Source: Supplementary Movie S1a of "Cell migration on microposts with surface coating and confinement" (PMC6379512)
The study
The authors make arrays of soft silicone (PDMS) microposts, vary the post spacing, where the adhesion protein fibronectin is coated, and whether a cover is added above, and film how MC3T3-E1 osteoblastic cells (a mouse line) behave on them.

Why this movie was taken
It is the condition in which fibronectin was contact-printed only on the post tops and the remaining surfaces were blocked with Pluronic F-127, with no cover; other movies show posts coated all over. It appears to be a single bright-field view from above, with no fluorescent marker. The regularly arranged round objects are the posts, 3 µm in diameter in a hexagonal array; the edge-to-edge spacing is probably 5 µm but is not stated for this movie. The blue mark or line is presumably the manually tracked path of one cell. The methods give one image per minute for up to 6 h; the exact span of this 86-frame file is not stated, and there is no printed clock or scale bar.

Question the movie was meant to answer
How do the shape and position of cells on these posts change over time, if at all?

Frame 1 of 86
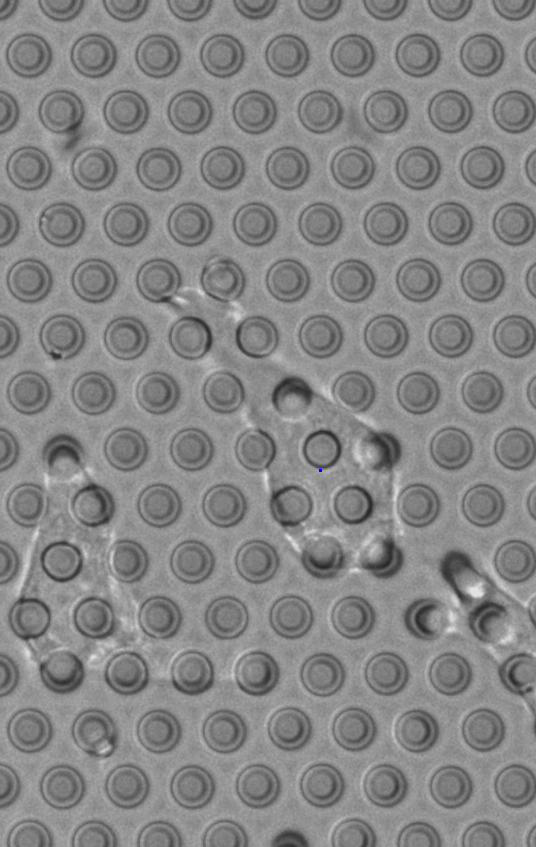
MC3T3-E1 osteoblastic cells are gripping a bed of flexible pillars, where the only places to hold are the fibronectin-coated post tops. In such cells, integrins bind fibronectin and connect through adhesion proteins to actin, and myosin II pulls on that actin. Because Pluronic blocks the post sides and floor, a cell should stay suspended across the tops. To move, it must reach a new top with a protrusion, build adhesion there and release old ones at the rear. The movie asks whether cells on these isolated footholds do this or stay put.

Three cells are already spread and under tension. The tracked cell spans a cluster of posts and narrows into a process reaching several posts away, while its neighbour forms a rough triangle. Their free edges run taut from post to post, as expected of a contractile cortex hung between discrete anchors. The tracked cell's outer posts lean inward, their tips displaced from their bases, while posts beneath its middle stay nearly upright, so traction is concentrated at the periphery. The third cell, partly out of view, bends its posts most strongly. The tracked cell's process could be a leading protrusion or an unretracted tail; one frame cannot tell direction.

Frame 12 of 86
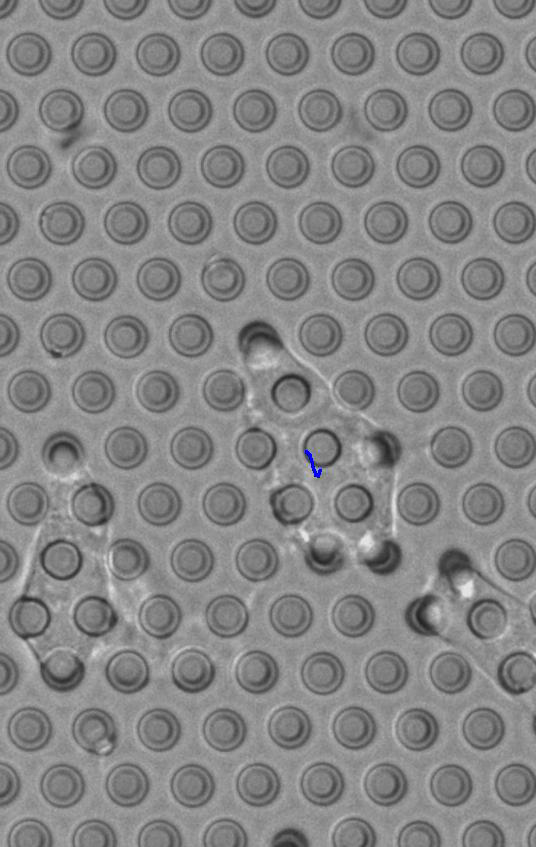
The tracked cell is pulling in its long process without stepping onto new posts. The process lets go of its farthest contacts one after another, first the outermost top, then its neighbours, until it ends on a single post nearer the body. Those distant posts were hardly bent, so their adhesions probably carried little force and were easily lost. As they go, the new end post leans steeply toward the cell, while the next post inward, strongly bent before, straightens. Contractile load has thus passed to the outermost remaining anchor, probably through actomyosin spanning the process.

The opposite end keeps its bent posts, and the tracked point shifts less than one post spacing, slightly toward the process. So the process is retracting here, but this does not yet amount to migration.

In the third cell, an inner post also straightens while the outer one stays bent, again placing load at the edge. The triangular cell keeps its main footholds.

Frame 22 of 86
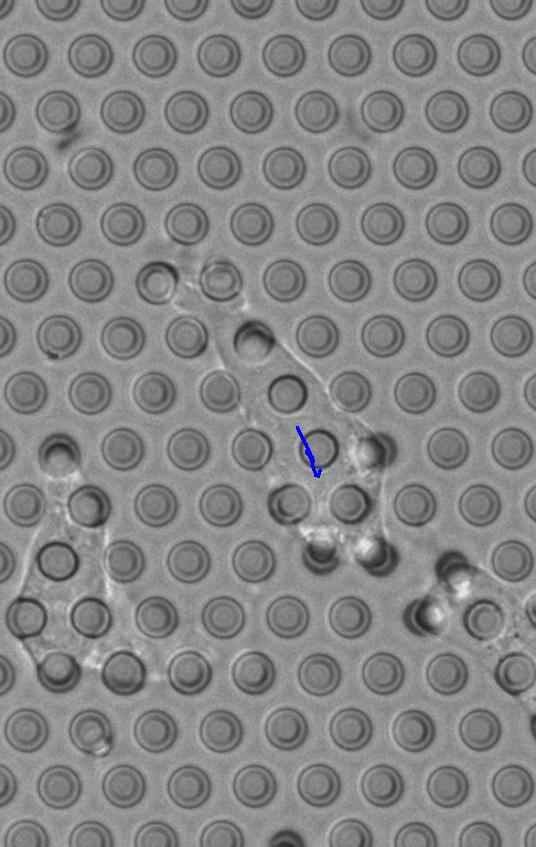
The tracked cell has reversed its retraction and is sending a new protrusion out from the same end. For the first few frames its tip still pulls on one steeply bent post. Then a thin extension reaches a post beyond it and widens into a sheet spanning two tops. This is probably actin polymerization carrying membrane across the gap until integrins meet fibronectin. The farther post then darkens at its rim, suggesting early traction, while the former end post leans less as the new contacts seem to share its load.

The rear posts stay strongly bent, so the cell is mostly lengthening. The tracked point moves toward the protrusion only late, after the new contacts form. A flank post straightened earlier, and the free edge there drew taut. This end now looks more like an intermittent leading edge than a tail.

The triangular cell has withdrawn much of its faint side sheet but holds a narrower extension along its bottom row, where the nearest post looks more engaged. The third cell keeps its bent edge posts.

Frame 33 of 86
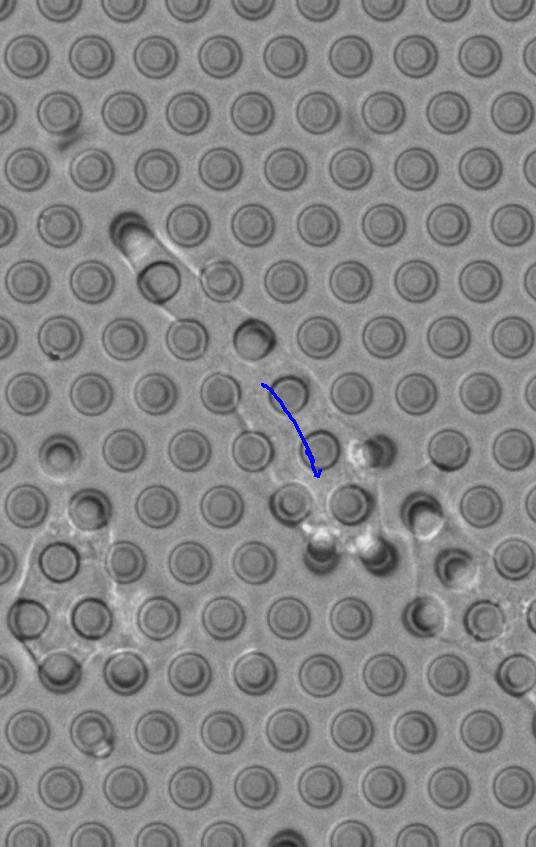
The tracked cell is advancing its front post by post, supporting the view that this end is a leading edge. It first bends the far post it had just gripped, then spreads a ruffling fan past it to the next top. Once this top is bound, it bends steeply toward the cell while the previous one straightens, so pulling load moves to the newest anchor. The fan's outermost part finds no lasting hold and withdraws, leaving a narrow tip with taut edges.

The tracked point follows by a little under one post spacing, then slows. The rear posts remain bent, so the cell body moves forward while the rear holds; probably actomyosin tension is not yet enough to break those adhesions.

The third cell makes a similar step toward the tracked cell. It touches a new post, bends it sharply, and relaxes the post behind; late on, it appears to reach another top. The triangular cell's apex post finally springs partly upright, suggesting weakened grip or lower tension there.

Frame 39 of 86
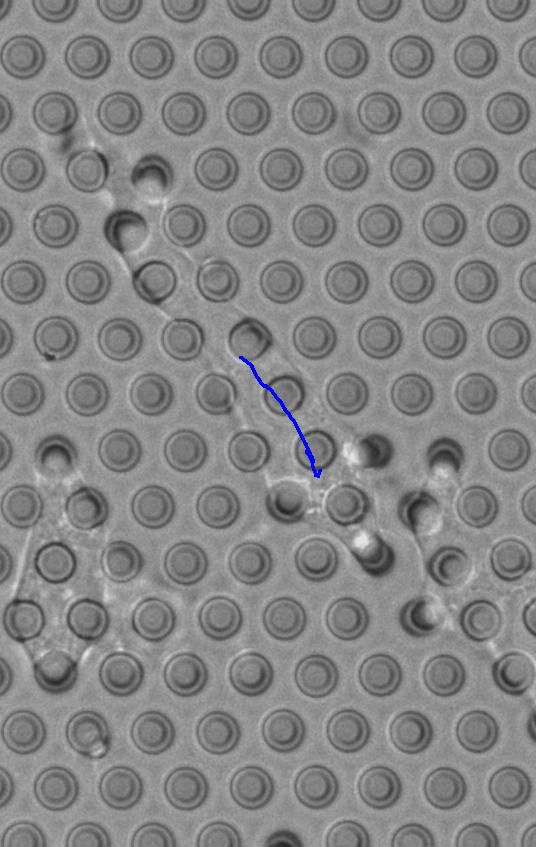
The tracked cell now lets go at the rear, the step missing until now. At the front, it first sends a thin protrusion past its bent end post and touches two new tops. As these contacts form, one of its steeply bent rear posts loses its grip and stands upright within about two frames. This abrupt recoil suggests adhesion failure under load, though regulated disassembly could have weakened it first. Only afterwards does one new front post bend sharply toward the cell, so strong pulling on that post did not trigger the release. The other steeply bent rear posts still hold, and the tracked point advances about half a post spacing. Extension, new grip and partial rear release now amount to stepwise migration.

The third cell confirms its reach to another top, progressively bending that post. The triangular cell drops a bottom-edge foothold and draws in its side, while its apex post bends again, so the earlier loss of tension there was temporary.

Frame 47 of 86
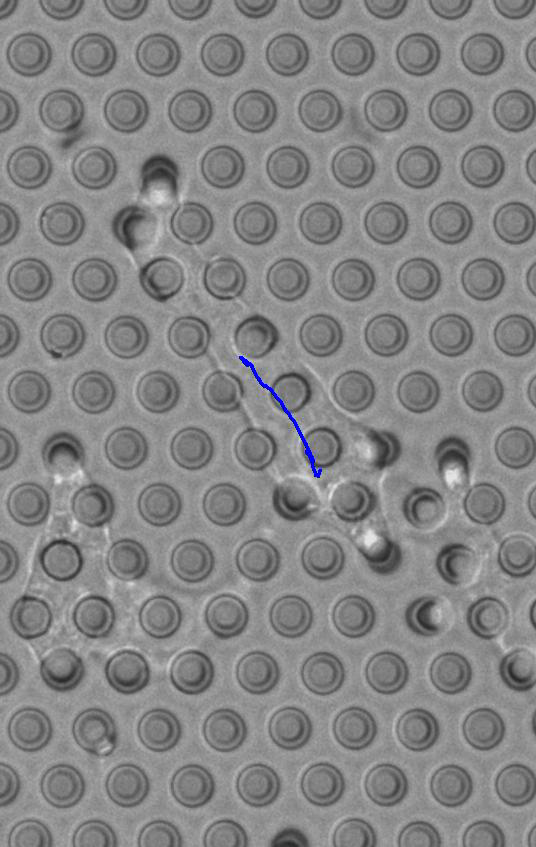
The tracked cell is now loading its anchors more than advancing. At the front it gives up one of the two tops it had just touched, as the thin strand to that post goes within the first few frames. The other new top then bends progressively more steeply toward the body, so tension seems to fall on the outermost surviving anchor, as it did when this end first retracted. The rear keeps its two steeply bent outer posts, with a taut, inward-curved edge between them, and the tracked point barely advances. Front and rear are probably in a tug-of-war that contraction has not yet resolved.

The third cell pulls its uppermost post more sharply. Late on, a faint ruffle appears along the side facing the tracked cell as the old taut edge there disappears, and the adjacent post partly straightens, suggesting load is redistributing to the upper anchor.

The triangular cell re-extends a sheet along its bottom row. Two posts there darken at their rims, suggesting new traction, while its bottom corner post straightens. Its earlier side withdrawal was therefore temporary.

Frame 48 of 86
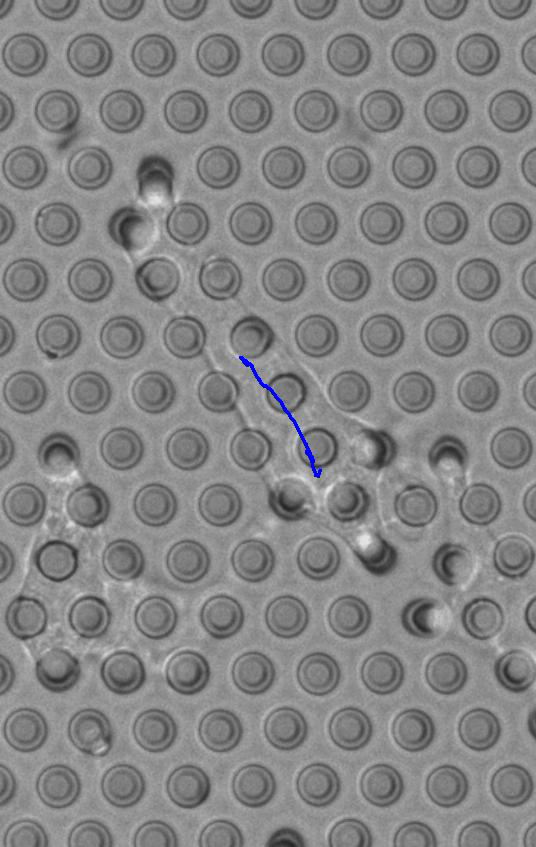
The third cell loses its grip on the post facing the tracked cell. That post was still leaning toward the third cell's body and now stands nearly upright, and the bright cell edge around its inner side is gone. Recoil within one frame interval suggests adhesions failing under load, perhaps after weakening, since this post had probably been straightening already.

The third cell's uppermost post also leans less rather than more, so the freed load has not simply passed to that anchor. Tension along this corner has probably dropped, while the posts farther down the same side stay strongly bent.

The tracked cell holds its steeply bent rear posts, which are the ones facing the third cell. A small spike now projects from its taut rear edge toward the released post, possibly a probing protrusion, though contact is uncertain and a strand left by the third cell is possible. Its front still holds too, so the tug-of-war persists. The small common shift of all posts is stage drift.

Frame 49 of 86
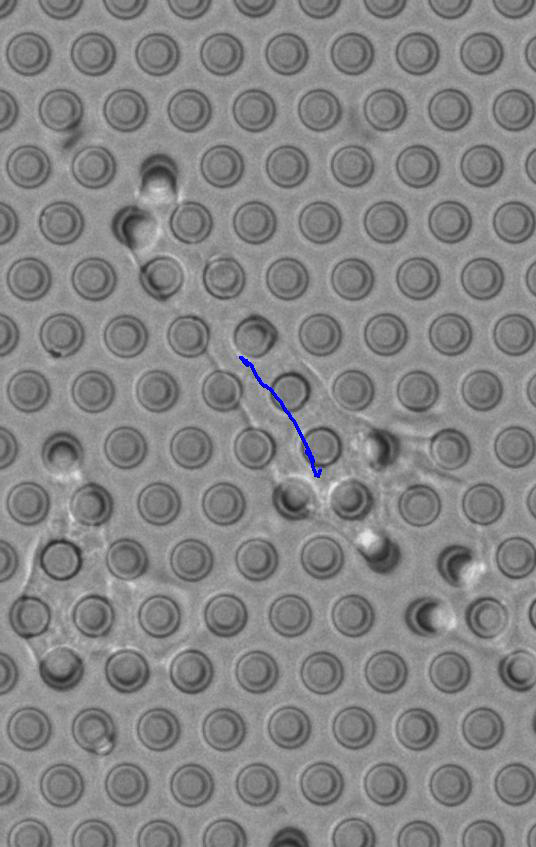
The third cell continues its withdrawal by losing its uppermost foothold. That post leaned steeply toward the cell a frame ago and now stands almost upright, with the strands below it gone. Its reduced lean in the last note was therefore probably the start of adhesion failure. The next post down the same side now bends more steeply toward the cell body, so tension has apparently moved to this new outermost anchor.

The tracked cell's rear quickly sends a protrusion into the vacated space, so protrusion is not confined to its leading end. Its taut, inward-curved rear edge gives way to a faint sheet with fine, finger-like extensions, some reaching the post just released. This supports reading the earlier spike as a probe, although strands left by the third cell could contribute. Actin polymerization probably drives the extension; whether the neighbour's retreat triggered it is unproven. The newly reached post shows little bending, so firm traction is not yet evident. The older anchors at both ends hold, and the tracked point stays put: the cell is reaching, not moving its body.

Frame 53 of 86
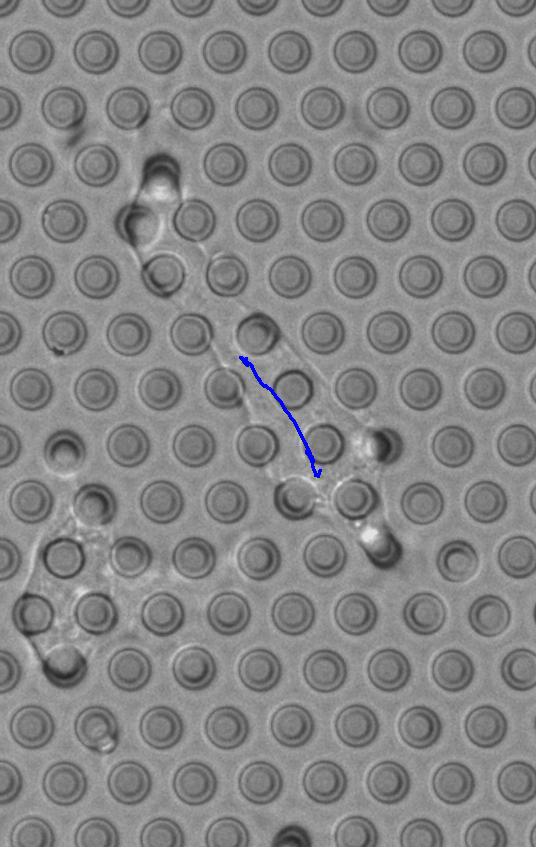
The tracked cell turns its rear-side probe into a firm pull, but the new foothold fails. Its fine extensions first shorten, leaving contact with the post the third cell gave up, which then leans steeply toward the tracked cell for two frames. In the last frame that post snaps upright and the cell edge beyond the older anchor is gone. Adhesion strength there was probably outpaced by actomyosin load. The older rear posts and the front still hold, a taut edge joins the two outer rear anchors, and the tracked point barely moves.

The third cell's withdrawal becomes a cascade. One steeply bent post releases and its inner neighbour immediately bends more; later the remaining edge posts recoil, and the cell leaves the visible area. This supports load passing to the surviving anchors until each fails in turn.

The triangular cell also draws in: its bottom-row sheet retracts and two posts there relax, then its apex post springs partly upright. It keeps a compact body, still bending its bottom corner post.

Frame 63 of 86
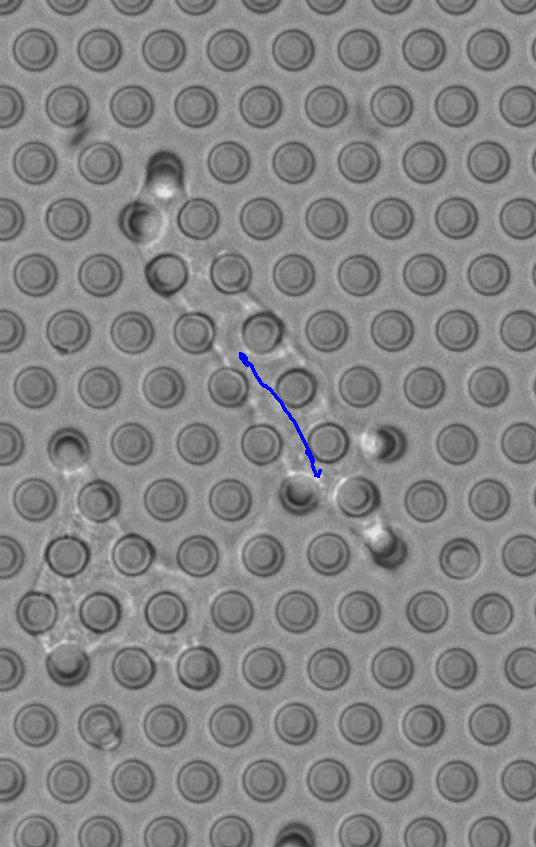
The triangular cell now makes the clearest move, spreading back across the posts it had vacated. A taut side edge gives way to a faint, thin sheet, which crosses to the third post of the bottom row and the neighbouring posts above it. Once that far post is reached, its rim darkens and it leans toward the cell, suggesting new integrin contacts coupled to actomyosin. Meanwhile the posts on the opposite side look less strongly pulled, and the bottom corner anchor still holds. Its compact shape was therefore another phase in a cycle of retraction and re-extension.

The tracked cell stays stalled. Its front briefly pushes a faint sheet past the strongly bent end post, toward two tops of the next row, then withdraws it within a few frames without bending either; the probe probably formed no adhesion able to carry load. Both outer rear anchors hold, and the inner rear post on the opposite flank bends slightly more. The long taut edge on the anchors' side buckles inward around the posts, probably as local tension or adhesion changes. The tracked point barely moves: remodelling continues without net migration.

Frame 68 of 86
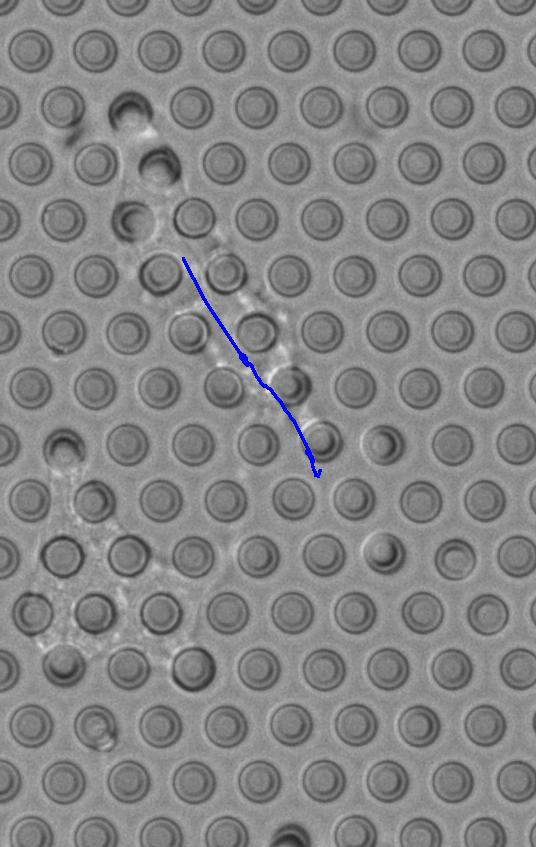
The tracked cell's tug-of-war ends as its rear lets go and its body surges toward the front. Protrusion comes first. The membrane spreads around the leading end post, then fine extensions reach a top in the next row, and that post bends steeply toward the cell within a frame or so. The brief sheet seen earlier at this end was probably a first attempt at this step. One outer rear anchor starts to straighten as the protrusion spreads, before the new post bends, so strong pulling on that post was not what began the release. When the new post does bend, the other outer rear anchor and the inner flank post have also largely recoiled, and the trailing end draws up to surviving posts, which bend in turn.

Actomyosin tension may have torn weakened rear adhesions, with regulated disassembly contributing; the movie cannot separate them. Only after this release does the track extend nearly two post spacings in two frames, in the same direction as before, so the stalled body is freed and moves quickly.

The triangular cell keeps its regained footholds, and its far bottom-row post bends more strongly.

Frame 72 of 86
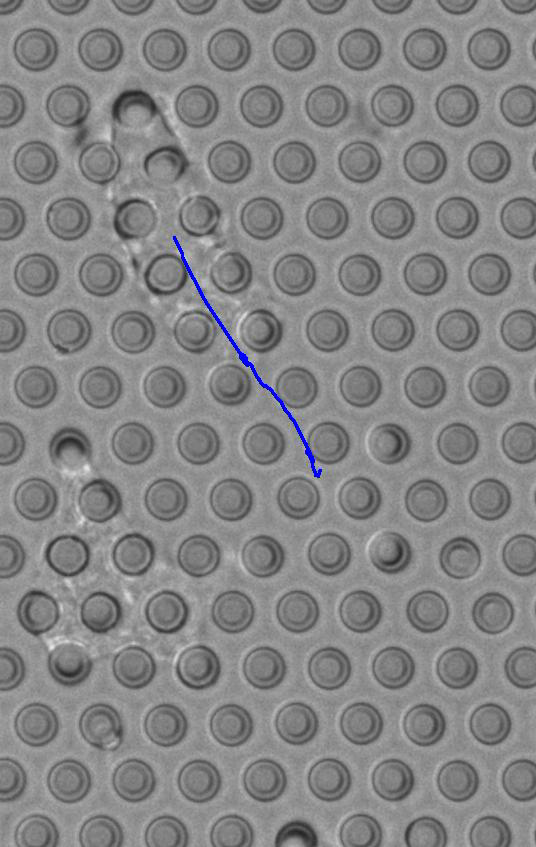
The tracked cell follows its surge by drawing its trailing end in behind the front. The tail gives up its last post within a frame, then lets go of the next outer top. Each time the post just inward on that side takes the load and leans toward the body, repeating the stepwise failure seen in its neighbour. The tail then slows, held by that bent post and a weaker contact nearby.

At the front, the narrow extensions fill into a sheet with taut edges hung from the leading post, which stays steeply bent. The sheet later widens to touch a flank post, with no clear pull there yet. Two strongly bent posts behind the leader straighten partway, so the newest anchor probably now bears more of the traction. The tracked point advances only about a third of a post spacing, so this phase mainly shortens the cell.

The triangular cell keeps its bent apex and footholds, though its far bottom-row post looks slightly less loaded.

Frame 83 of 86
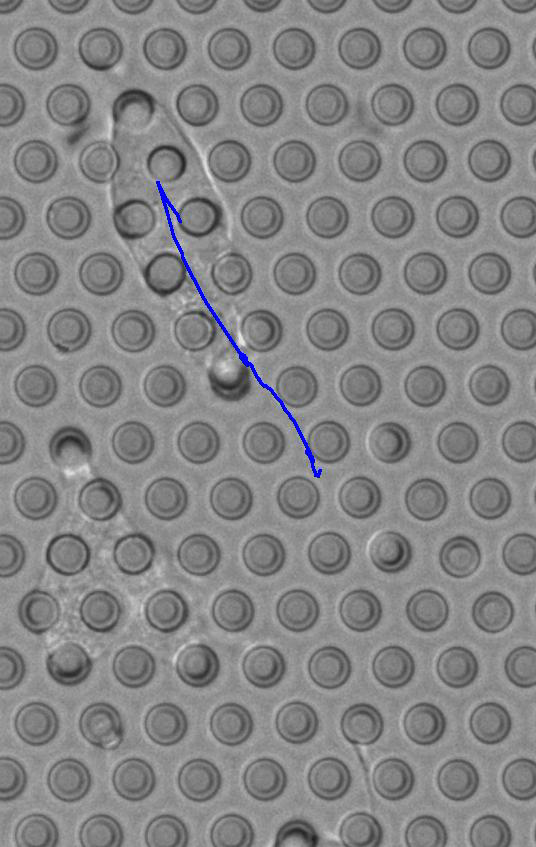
The tracked cell advances, then stalls again as its trailing end re-anchors. Its tracked point first jumps nearly one post spacing toward the front. Then a tail post that had been only slightly loaded bends steeply toward the body within one frame, and a faint sheet briefly spreads beyond it before withdrawing. The tracked point then slips back by more than half a spacing and stops. Renewed adhesion and actomyosin pulling at the tail probably resist the front.

The leading post stays strongly bent. By the end, ruffled flanks have smoothed into taut edges, suggesting a contractile cortex, while a fine tip appears to touch a post farther ahead, whose near rim darkens. Firm traction there is unproven.

The triangular cell largely holds its position, but late on it seems to reach a fourth post of the bottom row, which darkens and leans slightly toward it. Another cell, mostly out of view, extends a thin process to a post top.

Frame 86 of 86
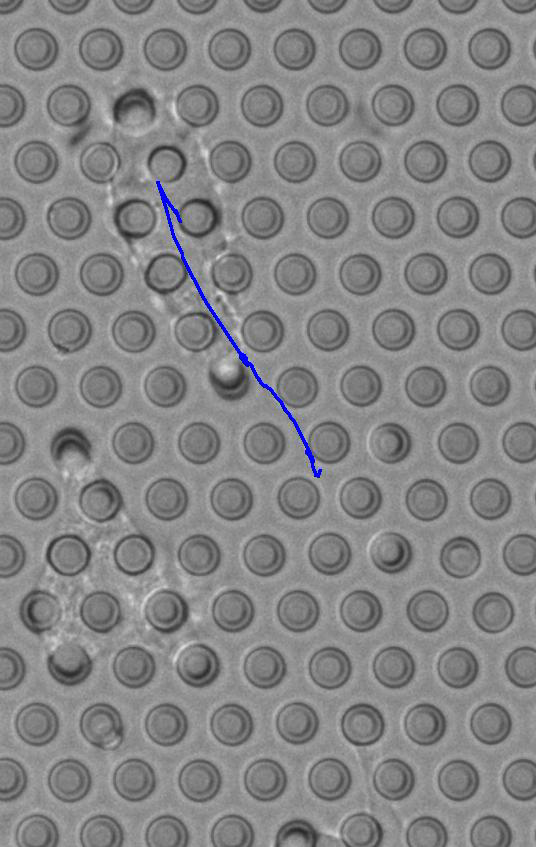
The tracked cell is probing again without moving. Its smooth, taut flanks give way to ruffled, irregular edges, first beside the leading post, where a faint sheet spreads around the bent top toward a flank post, and then along both sides. Actin-driven protrusion probably now exceeds contraction at the margin, although a local loss of cortical tension could look similar. No newly reached post bends firmly, and the post ahead has lost the darkened rim I noted, so that touch did not mature into a lasting grip. The leading and tail posts stay steeply bent and the tracked point stays put, so the two ends still oppose each other.

The triangular cell drops its far bottom-row foothold in the last frame: that post stands upright while the next one inward looks more loaded, repeating the inward transfer seen before. The mostly hidden cell's thin process pulls its post for two frames, then the post largely relaxes, so that grip was real but brief.

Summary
MC3T3-E1 cells hang between fibronectin-coated post tops, probably through integrin adhesions loaded by actomyosin, and move by gripping new tops and releasing old ones. The tracked cell first shortens its process (by frame 12), re-extends the same end (by 22) and advances post by post (33). One rear post recoils by frame 39, then the body stalls while both ends pull. At frames 64–66 the remaining rear anchors fail as the front grips a new top, and by 68 the body has jumped nearly two post spacings. It advances again by frame 74, slips back by 83 and stops, still ruffling at 86. Its path keeps one direction apart from that slip; the end facing the third cell is the rear throughout, even when it probes at frames 48–52. If one frame is one minute, this spans about 85 minutes.

The third cell releases post after post and is out of view by frame 53. The triangular cell reshapes in place; late on it touches a fourth bottom-row post and loses it in the last frame.

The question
Both shape and position change, but differently among cells. The tracked cell spans about 5.5 post spacings at frame 1, 4.5 at 12, 7 at 49, 6 at 68 and 4.5 at 86. It ends a little over four post spacings from its start; frames 33, 49, 68 and 86 show its stepwise path. The triangular cell repeatedly withdraws and re-extends without clear net migration (1, 33, 49, 68, 86). The third cell leaves view between 49 and 53. The movie clearly shows that top-only fibronectin without a cover permits migration, but answers only partly for the condition: few cells, and neither spacing nor time interval is confirmed. In two sibling movies (S1b, S1c) the tracked cell stays within about one post spacing over 57 frames, but with one tracked cell each and conditions I could not confirm, this does not prove an effect of coating.

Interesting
First, load seems to pass inward to the next anchor as outer ones fail, notably in the third cell (frames 49–53) and the tracked cell's tail (68–72). This could make detachment a cascade. I am moderately confident, since lean is not calibrated force. Calibrated post deflections with paxillin imaging, plus laser release of single anchors, would test it.

Second, the tracked cell stalls while both ends pull, then moves quickly after rear release (47–68), suggesting adhesion-limited, stick-slip migration. The same cell line between facing post arrays likewise slowed as it elongated and traction rose at both ends, then reached top speed when its rear released [PMC9061871]. I am fairly confident of the pattern, less of its cause. Faster imaging with mild myosin II inhibition, or altered fibronectin density, could separate force-driven rupture from regulated disassembly.

Third, the tracked cell's rear probes toward posts within a frame of the third cell releasing them (48–49), and even bends one before losing it (51–53). Neighbour retreat might free space or relieve contact inhibition, but coincidence or leftover strands are plausible for the first contacts; confidence in a causal link is low. Differently labelled membranes and induced retraction of one neighbour would test it.

